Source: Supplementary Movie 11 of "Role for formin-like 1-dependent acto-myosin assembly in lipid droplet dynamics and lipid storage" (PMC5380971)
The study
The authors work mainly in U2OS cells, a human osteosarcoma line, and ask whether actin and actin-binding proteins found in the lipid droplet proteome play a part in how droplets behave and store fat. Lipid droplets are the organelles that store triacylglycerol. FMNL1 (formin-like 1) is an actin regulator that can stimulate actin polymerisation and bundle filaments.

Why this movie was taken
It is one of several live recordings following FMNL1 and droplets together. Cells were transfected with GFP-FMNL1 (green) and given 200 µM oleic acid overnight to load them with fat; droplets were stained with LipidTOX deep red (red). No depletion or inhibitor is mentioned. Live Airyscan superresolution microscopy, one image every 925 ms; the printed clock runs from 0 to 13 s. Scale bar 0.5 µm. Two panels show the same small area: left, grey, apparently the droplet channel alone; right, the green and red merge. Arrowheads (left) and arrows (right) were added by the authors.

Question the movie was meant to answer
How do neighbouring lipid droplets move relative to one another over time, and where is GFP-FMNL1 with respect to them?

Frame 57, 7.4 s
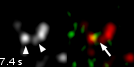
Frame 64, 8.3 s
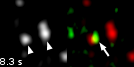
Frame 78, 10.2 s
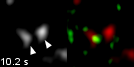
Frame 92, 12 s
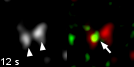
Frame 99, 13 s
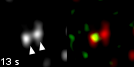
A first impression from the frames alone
After FMNL1 builds up on one droplet, the neighbour comes in over five successive intervals toward a droplet that hardly moves along the line between them. Seen: up to 8.3 s the distance between centres goes up and down. From 8.3 to 13 s it falls at every image, ending a little under 60% of its widest value. The drop is not shared equally: along the line between them the FMNL1-bearing droplet almost stops wandering, though it still shifts sideways, and the neighbour makes nearly all the approach. GFP-FMNL1 on the stationary droplet rises at 8.3 s and is largest at 9.3 s, while the droplets are still far apart, so the build-up comes before the approach. The notes compared FMNL1 and distance at the same moment and found no relation; a delayed relation was not considered. Inference: actin built from the FMNL1 patch could anchor its own droplet and draw in or capture the neighbour. Against this, the run starts from the widest separation, so a return toward the average is expected, and bright FMNL1 at 3.7-4.6 s was followed by separation.

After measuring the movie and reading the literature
Fat droplets rejoin; FMNL1's role unproven
Late in a 15-image movie, two fat droplets come back together, one making nearly all the approach while the other carries a bright patch of the actin regulator FMNL1, but this was seen once, did not follow the earlier FMNL1 peak in the same pair, and was not found in the one long movie that could test it.

No test of cause is possible here: there is no FMNL1 depletion or mutant, no depth and no actin label in this recording. What can be checked is whether the event is real and whether it recurs.

Seen. Two lipid droplets in an oleate-fed U2OS cell repeatedly part and meet; the left one, L, carries a GFP-FMNL1 patch. The movie has 15 distinct images. Centre distance falls in 5 of 5 final intervals, 20.7 to 11.8 px, 0.56-0.59 of its widest value by every segmentation. The neighbour supplies 7-8 px of inward motion and L about 1 px. FMNL1 on L doubles at 8.3 s and peaks at 9.3 s, after the first step of approach; the patch is saturated and green across the field is also brightest then. L moves less along the joining line (p 0.018-0.063, window chosen after looking), but its sideways motion tends to grow and its total motion is not detectably reduced.

Against a causal reading. Of two FMNL1-high episodes in this pair, one preceded approach and one preceded separation. Shuffled distance steps give a five-step run of falls 38% of the time; random series give five falls straight from the maximum in 4-16% at lag correlations of 0.5 to 1. FMNL1 does not predict the next step at any lag tried, with few steps and low power. The only long independent movie (Movie 13: 10 pairs, 9 droplets) shows neither approach after FMNL1 nor quieting, though its droplets are larger and sampling slower. Movie 10 is the same cluster earlier and separates with FMNL1 bright on one droplet. Movies 8 and 12 have four images each, chosen for dissociation.

In favour of it. Under weak step correlation the run is rare (0.9-2.2%); FMNL1 against distance change over 3-4 intervals is -0.61 and -0.56, but the final event alone drives this.

Inference. This is probably a wandering pair returning after its widest excursion, perhaps helped by rotation or focus, since L changes shape and dims at 10.2 s. Whole-field drift does not fit.

The paper already reports that droplets reassociate with FMNL1 still attached, citing this movie, and Supplementary Fig. 6b prints the sequence. Figs 4 and 5 link FMNL1 to dissociation, and the Discussion suggests it may prevent reassociation. Asymmetry and order are unreported there, but rest on one event. INF2 restraining organelles is the nearest precedent for damping; FMNL2 pushing vesicles is the opposite.

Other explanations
1. FMNL1-built actin anchors L and captures or draws in the neighbour: about 7%. For: order in this one event; axial quieting; patch on L's neighbour-facing side. Against: 1 of 2 episodes goes the other way; total motion of L not detectably reduced; no repeat in Movie 13; actin is not labelled here, and the paper's triple-label figure links FMNL1 then actin to separation.
2. Tilt, focus change, or L changing shape or overlapping a satellite, shortening the 2D distance: about 13%. For: at 10.2 s L becomes elongated, its smoothed peak drops from 232 to 144 while its area rises from 119 to 161 px, with satellite droplets beside it in neighbouring images. Against: all thresholds agree on distance and the bodies visibly touch at 13 s. Single plane, cannot be settled.
3. Stage or cell drift: rejected as the main cause. L moves about 1 px net along the line and the neighbour about 8; the clipped lower-right droplet stays near (66,55). Against my rejection: a top-edge droplet appears to go from x = 19 to x = 9 between 8.3 and 10.2 s, hinting at local flow, identity unverified.
4. Neighbour moved by microtubule motors or other actomyosin: about 5%, untestable here.

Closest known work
Nearest: PMC5380971 (opened; the source). Same event, with reassociation and FMNL1 persistence reported. Left as new: only the asymmetry of the approach and the FMNL1-then-approach order, both from one event and not distinguished from chance.
PMC11245118 (opened, passages): formin INF2 restrains organelle motion in U2OS; endosomes, lysosomes and mitochondria move more in the knockout, and actin-polymerising activity is needed. Same idea of a formin damping motion; different formin and organelles, population measurement.
PMC8800513 (opened, passages): formin inhibition or silencing makes caveolin-1 vesicles larger, fewer and slower; opposite sign, not lipid droplets.
PMC10037683 (opened, passages): FMNL2 polymerises actin on ANGPTL4 vesicles and its loss lowers motility; pushing, not anchoring, and no pairs.
PMC10346980 (search abstract only, not opened): pollen-tube lipid droplet trafficking depends on F-actin and is slowed by SMIFH2.
Six searches (titles and abstracts only) returned no paper on FMNL1-led capture of neighbouring droplets.

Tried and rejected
Peak centroid, two fixed thresholds and relative thresholds of 0.3, 0.5 and 0.7: distance result stable; L-along p 0.018-0.063. FMNL1 thresholds 40 and 100: same pattern. Correlations at lags 0-5, changes over 1-5 intervals, partial for current distance: only the 3-4 interval changes look negative, driven by the final event. First Movie 13 tracking used panels containing drawn arrows; it gave a step-FMNL1 Spearman of -0.22 across droplets, which favours quieting, and 34 pair lag values with extremes on both sides (3 at or below 0.02 and 6 at 1.0 of their shift nulls). Repeated on the arrow-free merge, with drift correction and within droplets, the median is -0.05, so I do not use the pooled value. Movie 10 (7 steps) gives weakly positive FMNL1-to-next-step values (0.16-0.41) on the bearing droplet, i.e. toward separation; the left droplet's 9 px jump makes its identity uncertain. Sensitivity check: the distance measure detects the visible separation in Movie 10 (9.0 to 21.9 px); the lag test itself has no positive control.

